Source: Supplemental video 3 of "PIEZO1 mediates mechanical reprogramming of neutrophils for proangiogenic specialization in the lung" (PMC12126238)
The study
The authors use intravital microscopy in living, anaesthetised mice to compare how neutrophils move, change shape and signal in the vessels of different organs.

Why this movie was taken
It is part of a comparison of neutrophil calcium signalling between organs; a companion movie films the lung. The mice are Ly6G-Salsa6f, in which neutrophils express tdTomato (red) fused to the calcium indicator GCaMP6f (green, brighter when cytosolic calcium rises), so a rise in calcium increases green relative to red in a cell. No vessel dye is mentioned for this movie. A label at top left names the organ: liver in the first frame, spleen in the last. The methods give a 6 µm z-stack every 5 s for calcium imaging. The printed clock reads 0:00:00 in the first frame and 0:19:40 in the last; whether it restarts at the change of organ is not stated. Scale bar 40 µm. The paper mentions tissue autofluorescence as a possible artefact; the yellow and green signal outside red cells is not identified.

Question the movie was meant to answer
What does the calcium signal in neutrophils do over time in the liver and in the spleen?

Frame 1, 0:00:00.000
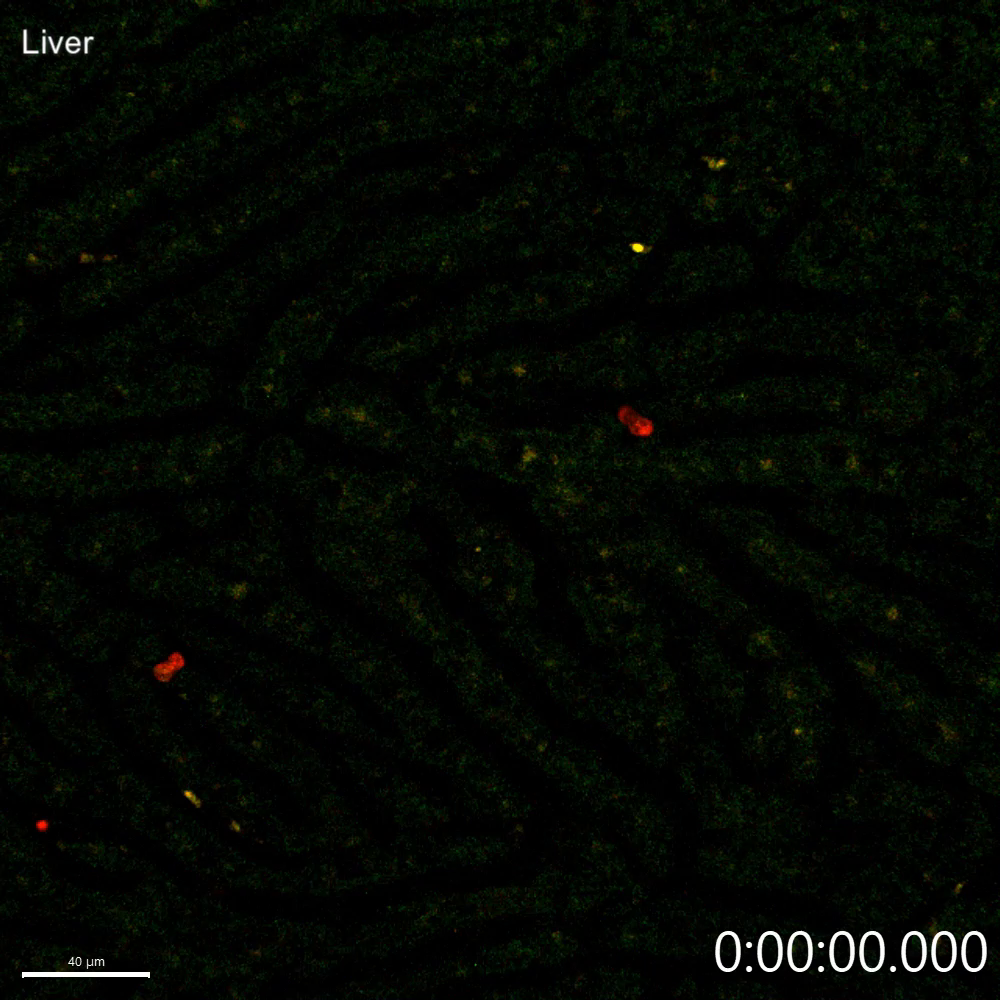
The liver's blood percolates between plates of hepatocytes through sinusoids, narrow capillaries with a fenestrated endothelium where passing neutrophils are slowed and can pause to survey the wall. With no vessel dye, the tissue maps itself: the hepatocyte plates give a faint, grainy glow, probably their own autofluorescence, and the sinusoids are most likely the dark branching channels between them.

In a neutrophil, chemoattractant receptors or adhesion can release calcium from internal stores and open plasma-membrane channels, and in other work such rises accompany arrest, shape change and activation. Salsa6f reports this inside each cell: tdTomato marks the neutrophil whatever its state, while GCaMP6f brightens as cytosolic calcium rises. The experiment asks how often, and for how long, that happens in liver and then in spleen.

Neutrophils are sparse here, as expected of a liver without obvious inflammation. Two elongated cells, about 10 µm long, lie at or beside presumed sinusoids, and a third tdTomato spot of about 4 µm may be a cell only grazed by the optical stack, or a fragment. All are dominated by tdTomato with little GCaMP6f, so their calcium appears low. The small spots bright in both channels are unidentified; pigment granules such as lipofuscin are plausible, and one frame cannot exclude calcium-high neutrophils.

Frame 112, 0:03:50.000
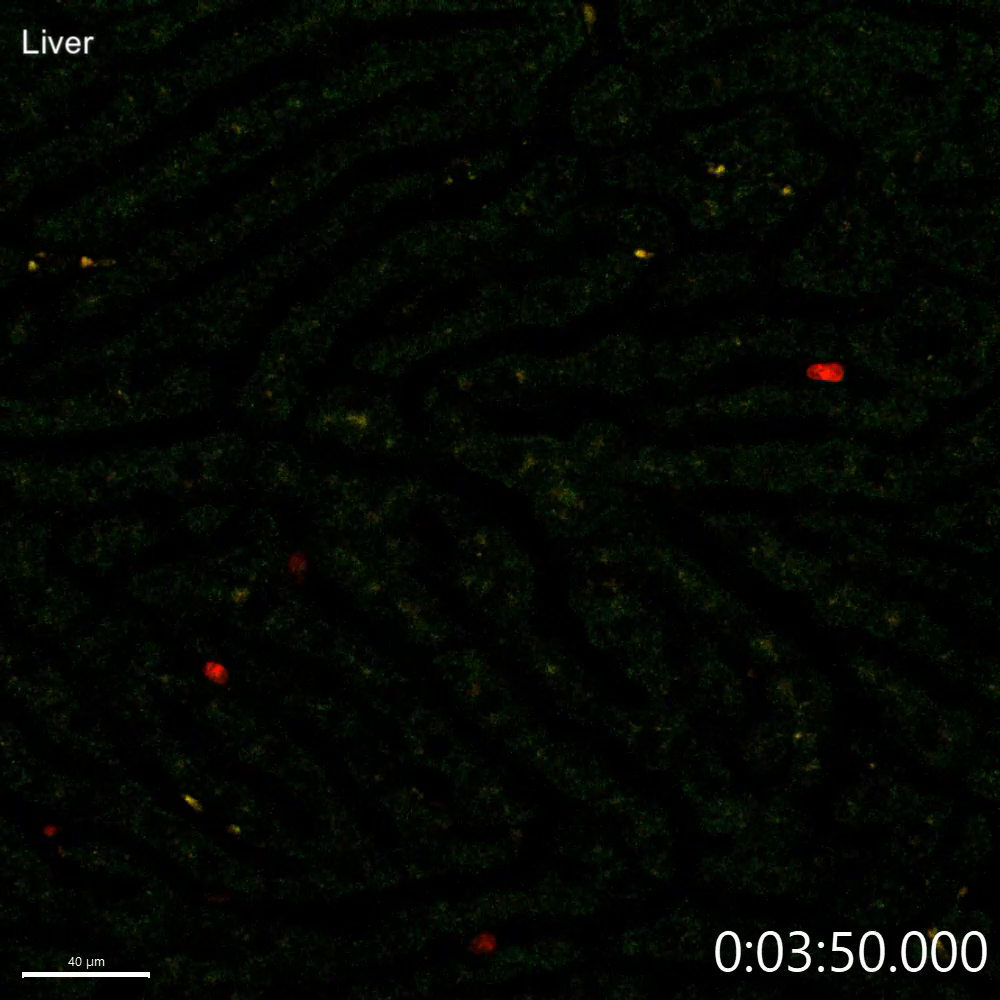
Neutrophils are passing through the sinusoids, some stopping on the way, and none shows an obvious calcium rise. The cell beside the central sinusoid is gone within about 15 s, while the one at lower left holds its place for about 110 s, shifting some 8 µm, then leaves by 2:05, when almost no neutrophils remain in view. Most others appear in only one or two of the 5 s samples.

One capture can be followed. A neutrophil near the lower edge travels roughly 23 µm between 2:35 and 2:45, lingers for 20 s, moves another 15 µm, then stays nearly still from 3:10 to 3:50. Such stop-and-go traffic fits transient adhesion or squeezing through narrow channels between stretches of flow.

Each neutrophil stays tdTomato-dominated whether moving, paused or arrested, so stopping here comes without a calcium rise at 5 s sampling. The doubly bright spots keep their positions as neutrophils come and go, favouring autofluorescent tissue over calcium-high neutrophils. The small tdTomato spot also stays put and dims, so it is probably a lodged fragment or a partly sampled, arrested cell.

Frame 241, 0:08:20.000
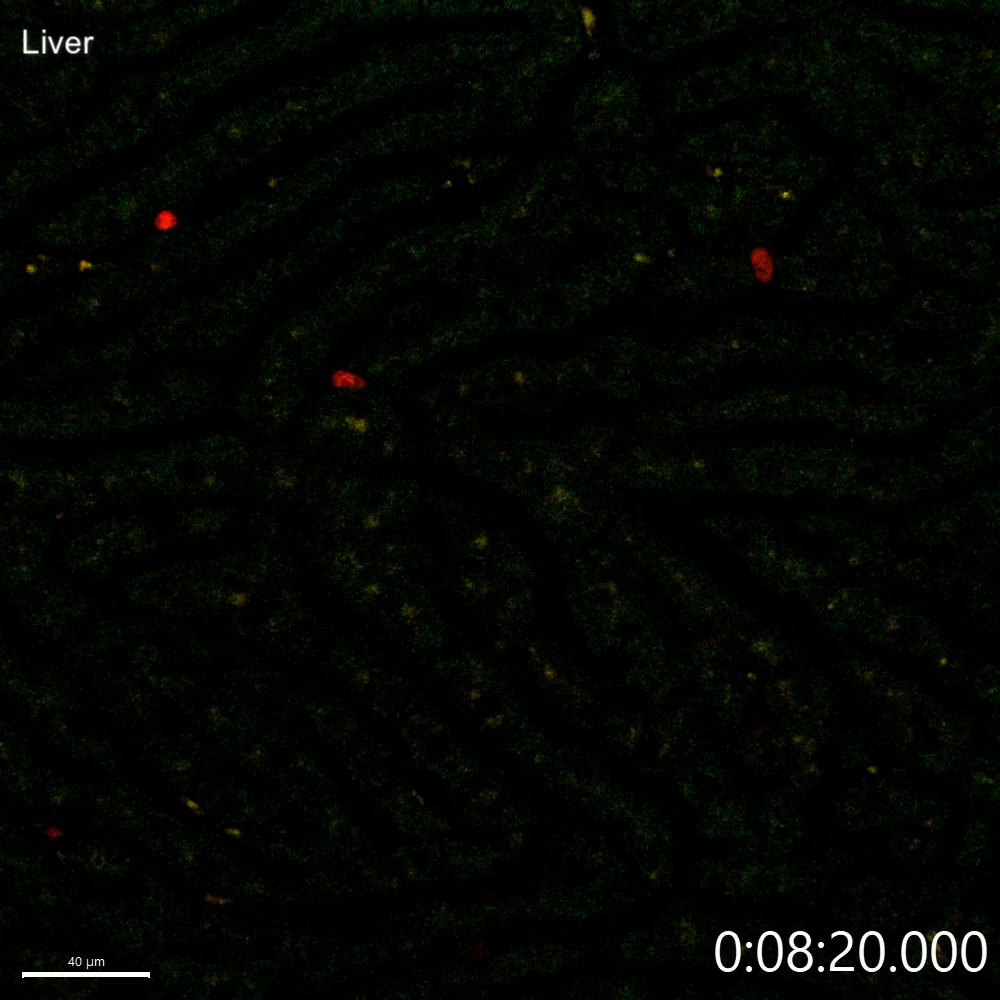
The sinusoids are holding two classes of neutrophil, fast transients and cells that stay for minutes. At one point in a right-hand sinusoid two different neutrophils stop in turn. The first is gone just after 3:50, the site stands empty for about 40 s, and a second occupies it from 4:35 to 4:55, so a local narrowing or adhesive patch may catch passing cells. By contrast, a single neutrophil near the central junction arrives at about 5:45, shifts roughly 12 µm, then holds its place from 6:00 to 8:20 with only small shape changes. The lower-edge cell also stays put beyond 6:45 while fading, probably through bleaching of its tdTomato or a slip out of the focal stack, since nearby fixed spots weaken too.

Holding still against flow for minutes suggests adhesion to the endothelium or physical trapping, and this movie cannot separate them. In every 5 s sample the held cells remain tdTomato-dominated without a clear GCaMP6f rise. Prolonged retention in this liver therefore does not seem to need sustained or repeated high calcium.

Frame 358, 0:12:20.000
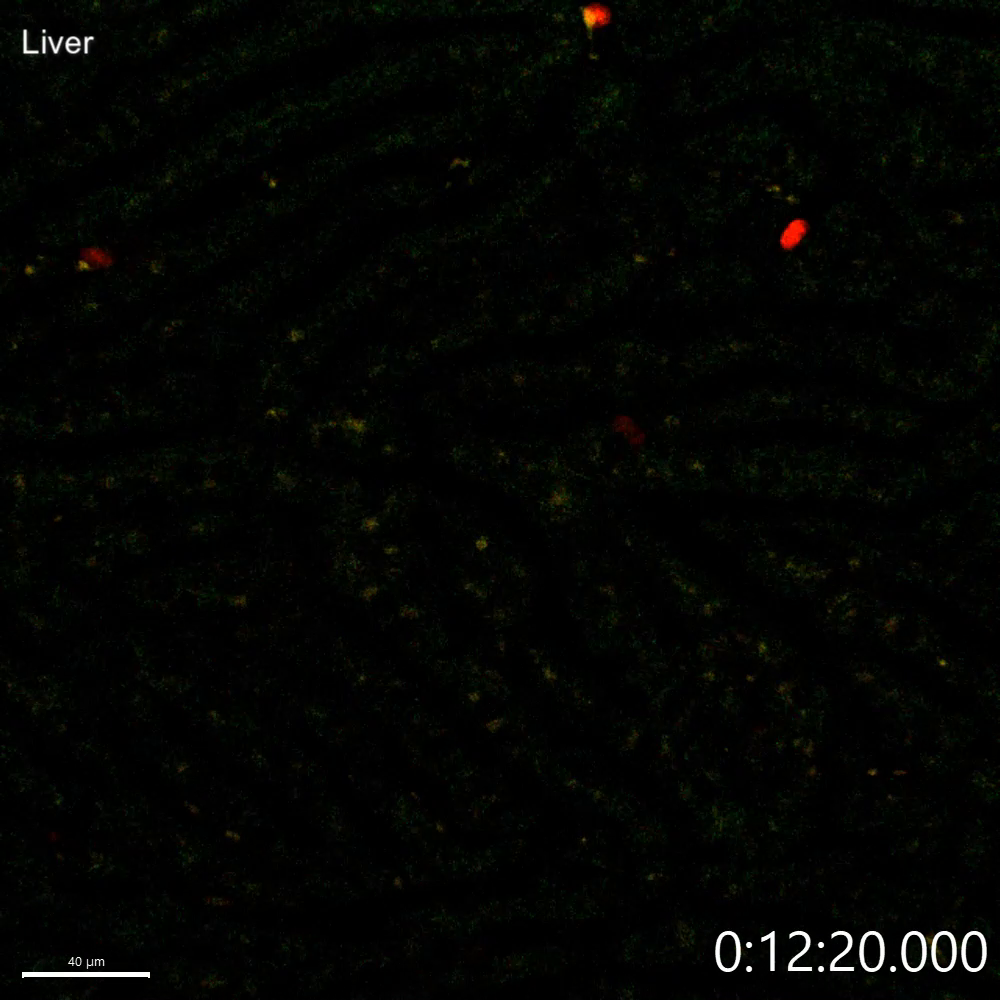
The liver sinusoids let go of their held neutrophils and keep exchanging them with the blood. The central cell that had held for over two minutes is gone by 8:30, so its retention was reversible, and its two neighbours are gone by 9:00. Two replacements at 9:00 have left by 9:40. At about 11:00 a neutrophil briefly occupies almost the same right-hand site as the one at 8:20, and another lies about 14 µm along the same sinusoid at 12:20, so this stretch may be a favoured route or slow point.

Slower residents also appear. A dim cell in the upper-left sinusoid stays stretched along the channel from 10:40 to about 12:10, then becomes compact and lies roughly 10 µm farther along by 12:20. That suggests it crawled or pulled in its rear rather than being carried by flow. Another stays at the top edge from 10:40 to 12:20.

That top-edge cell looks GCaMP6f-positive on one side, but the doubly bright spot was there before it arrived, and the part of the cell clear of it has a low ratio, so this is overlap with autofluorescent tissue. The other neutrophils remain tdTomato-dominated, giving no clear calcium rise during arrival, arrest or apparent crawling.

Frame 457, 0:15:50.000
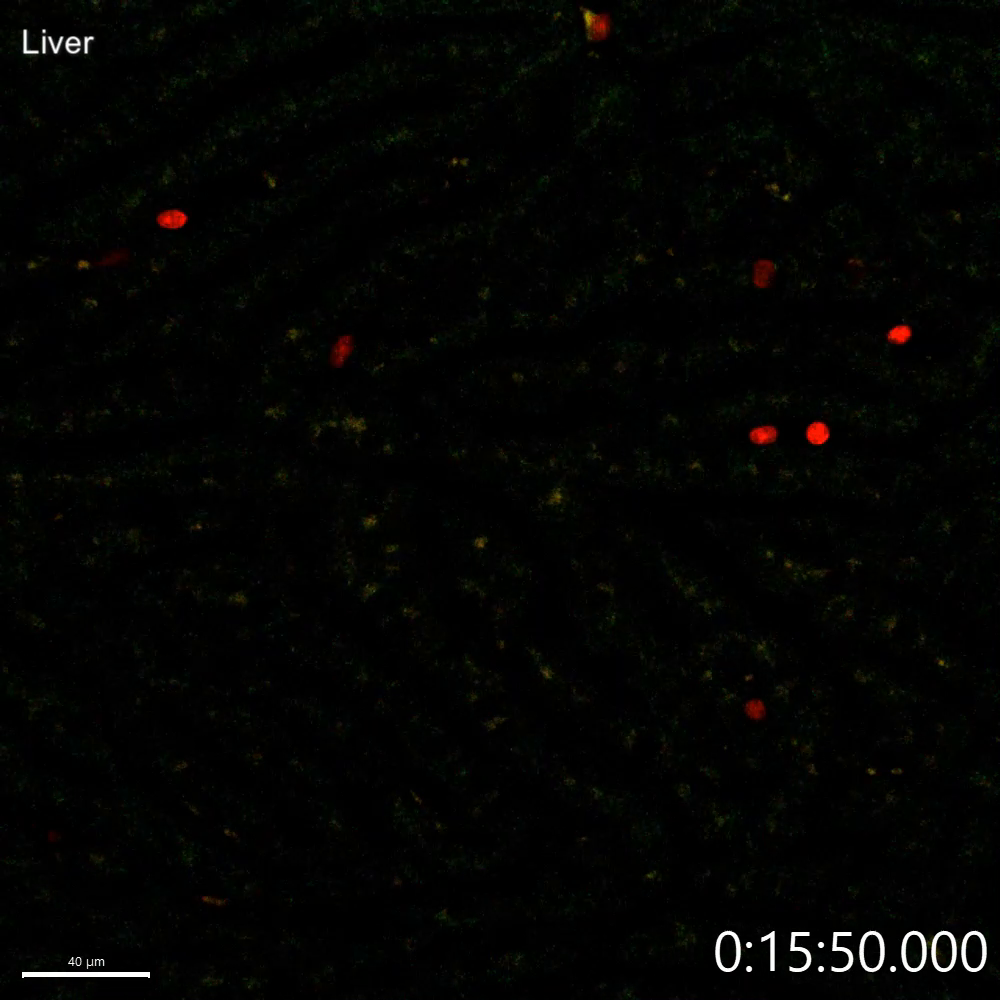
The liver sinusoids are still exchanging most neutrophils within seconds while retaining a few for minutes. The top-edge cell, resident since 10:40, has shifted only about 4 µm, and a new cell at lower right arrives by about 12:45, then stays rounded and nearly still to 15:50. The upper-left cell, which I suggested was crawling, now scarcely advances, then dims and stretches by 15:50, so any crawl was intermittent.

A neutrophil again uses the right-hand stretch at 14:05, elongated to roughly 15 µm, but does not stop: 5 s later it is about 10 µm farther along, and the site is empty by 14:15. Repeated traffic here could simply mark a preferred flow path. Then six clear new neutrophils appear between 15:15 and 15:50, one at that same site and another where two cells stopped in turn at 3:50 and 4:35. A chance cluster, or slower flow that makes passing cells easier to catch, could explain this without recruitment.

Newcomers and residents remain tdTomato-dominated, with no clear calcium rise. As the top-edge cell shifts, the doubly bright patch stays behind at its side, strengthening the case for autofluorescent tissue.

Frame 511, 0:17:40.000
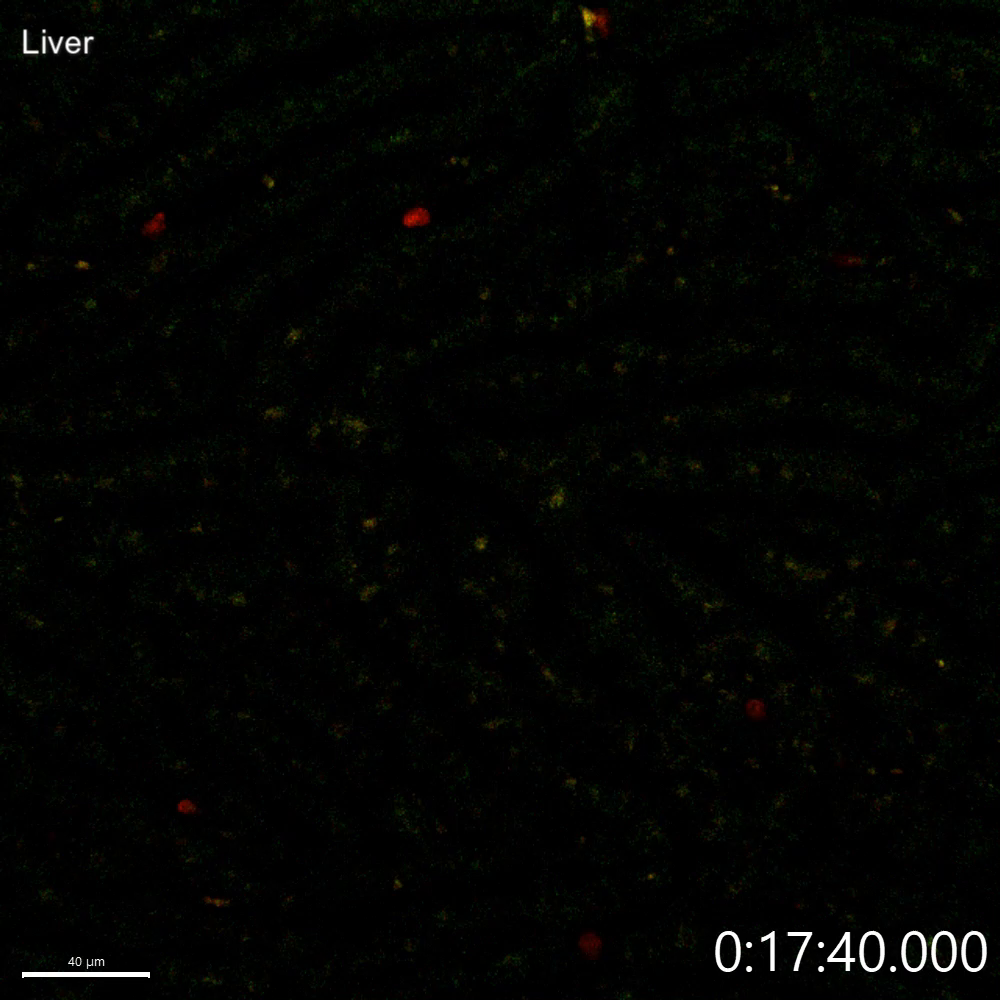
The liver sinusoids clear most of the neutrophil cluster within a minute, supporting a passing burst over lasting recruitment. Of the six newcomers, five have left by 16:45. Two of them pause about 17 µm apart in one right-hand sinusoid through 16:05. At 16:25 that channel holds one cell near the first cell's site and a dimmer one about 35 µm farther along, as if both stepped in the same direction, though their identities are uncertain.

The upper-left newcomer is retained, becomes less regular and shifts about 6 µm over 110 s, consistent with adhesion and slow crawling. The rounded lower-right cell has now held for at least 280 s, and the top-edge cell for about 400 s. A small lower-left neutrophil arrives by 16:45 and stays.

Several residents dim in tdTomato without gaining GCaMP6f. Newcomers still arrive bright, so bleaching of cells that stay in the imaged volume is a likely cause, with focal drift a possible addition. Release, crawling and long retention still show no clear calcium rise.

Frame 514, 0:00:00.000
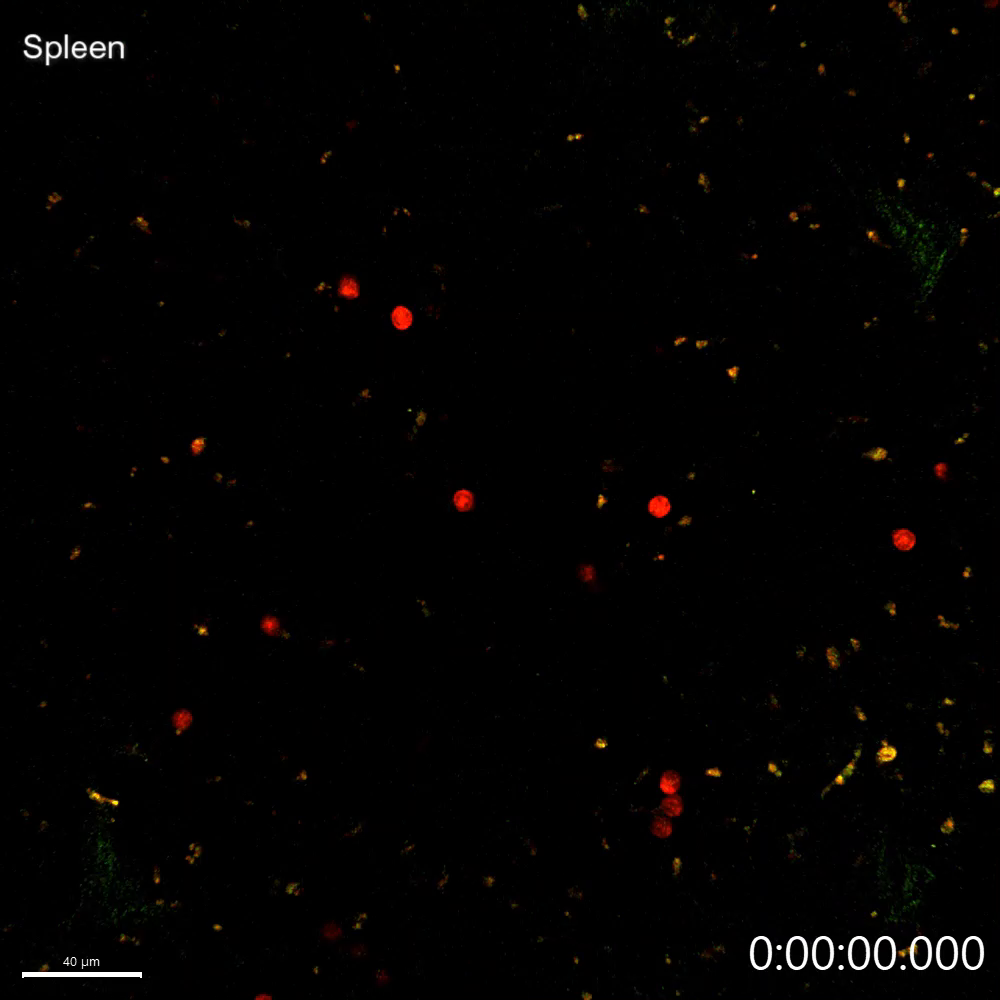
The recording moves to a separate organ, the spleen, and the clock restarts, so no neutrophil carries over from the liver. The mouse splenic red pulp has a largely open circulation: blood filters through macrophage-lined cords before re-entering venous sinuses, giving neutrophils places to linger outside ordinary capillaries. This view is probably red pulp, though no vessel marker confirms it.

About a dozen clear neutrophils are present, mostly round and about 7 µm across, unlike the often stretched cells in liver sinusoids. Three touch in a short row, perhaps sharing a niche or a narrow passage. Roundness suggests little confinement or polarization, but one moment cannot show whether they are arrested.

The clear neutrophils are tdTomato-dominated, so their calcium appears low at the start. The many doubly bright bodies are plausibly autofluorescent red-pulp macrophages loaded with pigment from digested red cells. One is round and nearly neutrophil-sized, so a calcium-high neutrophil remains possible there.

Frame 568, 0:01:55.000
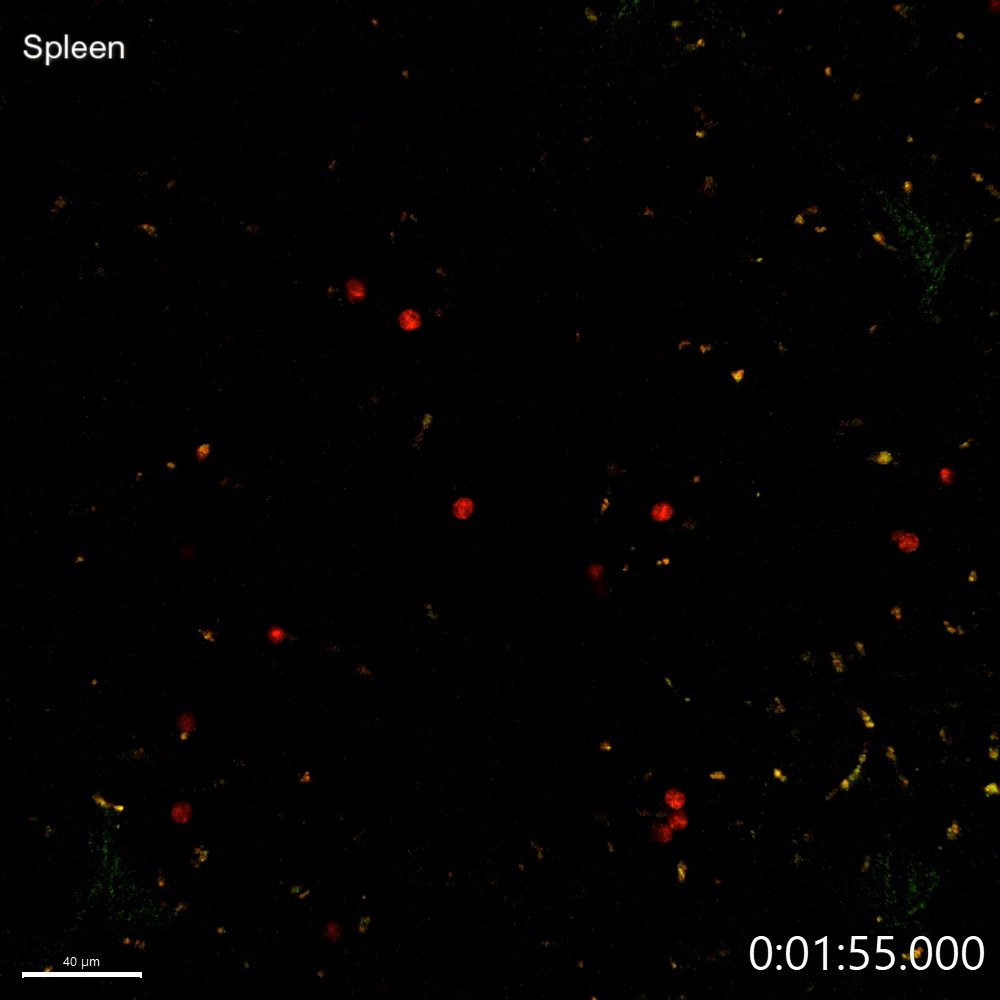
Two splenic neutrophils raise and lower their calcium here while lodged, so the spleen is not silent. The middle cell of the touching trio is tdTomato-dominated until 0:05, then its GCaMP6f jumps at 0:10 to roughly eight times its earlier green-to-red ratio. The signal falls by half at 0:15 and is mostly gone by 0:30, while its two neighbours and nearby autofluorescent spots do not change. Such a fast, cell-wide rise and slower fall is a calcium transient.

The round, doubly bright body I flagged behaves alike: bright in GCaMP6f at 0:00, lower by 0:05, bright again at 0:20, then a round tdTomato-dominated cell from 0:30. It shrinks and is gone by about 1:15. It was therefore most likely a neutrophil with two calcium peaks, lying against an autofluorescent strand that persists.

Most other clear cells hold their sites within a few micrometres for 115 s, after a tissue drift of about 2 µm, and stay round and tdTomato-dominated, so retention itself needs no sustained high calcium. The trio tightens from a row into a cluster; whether the transient contributed is unknown. Some traffic continues: one bright neutrophil appears on the left at about 1:15 and is gone 15 to 20 s later, and another is present at lower left by 1:55.

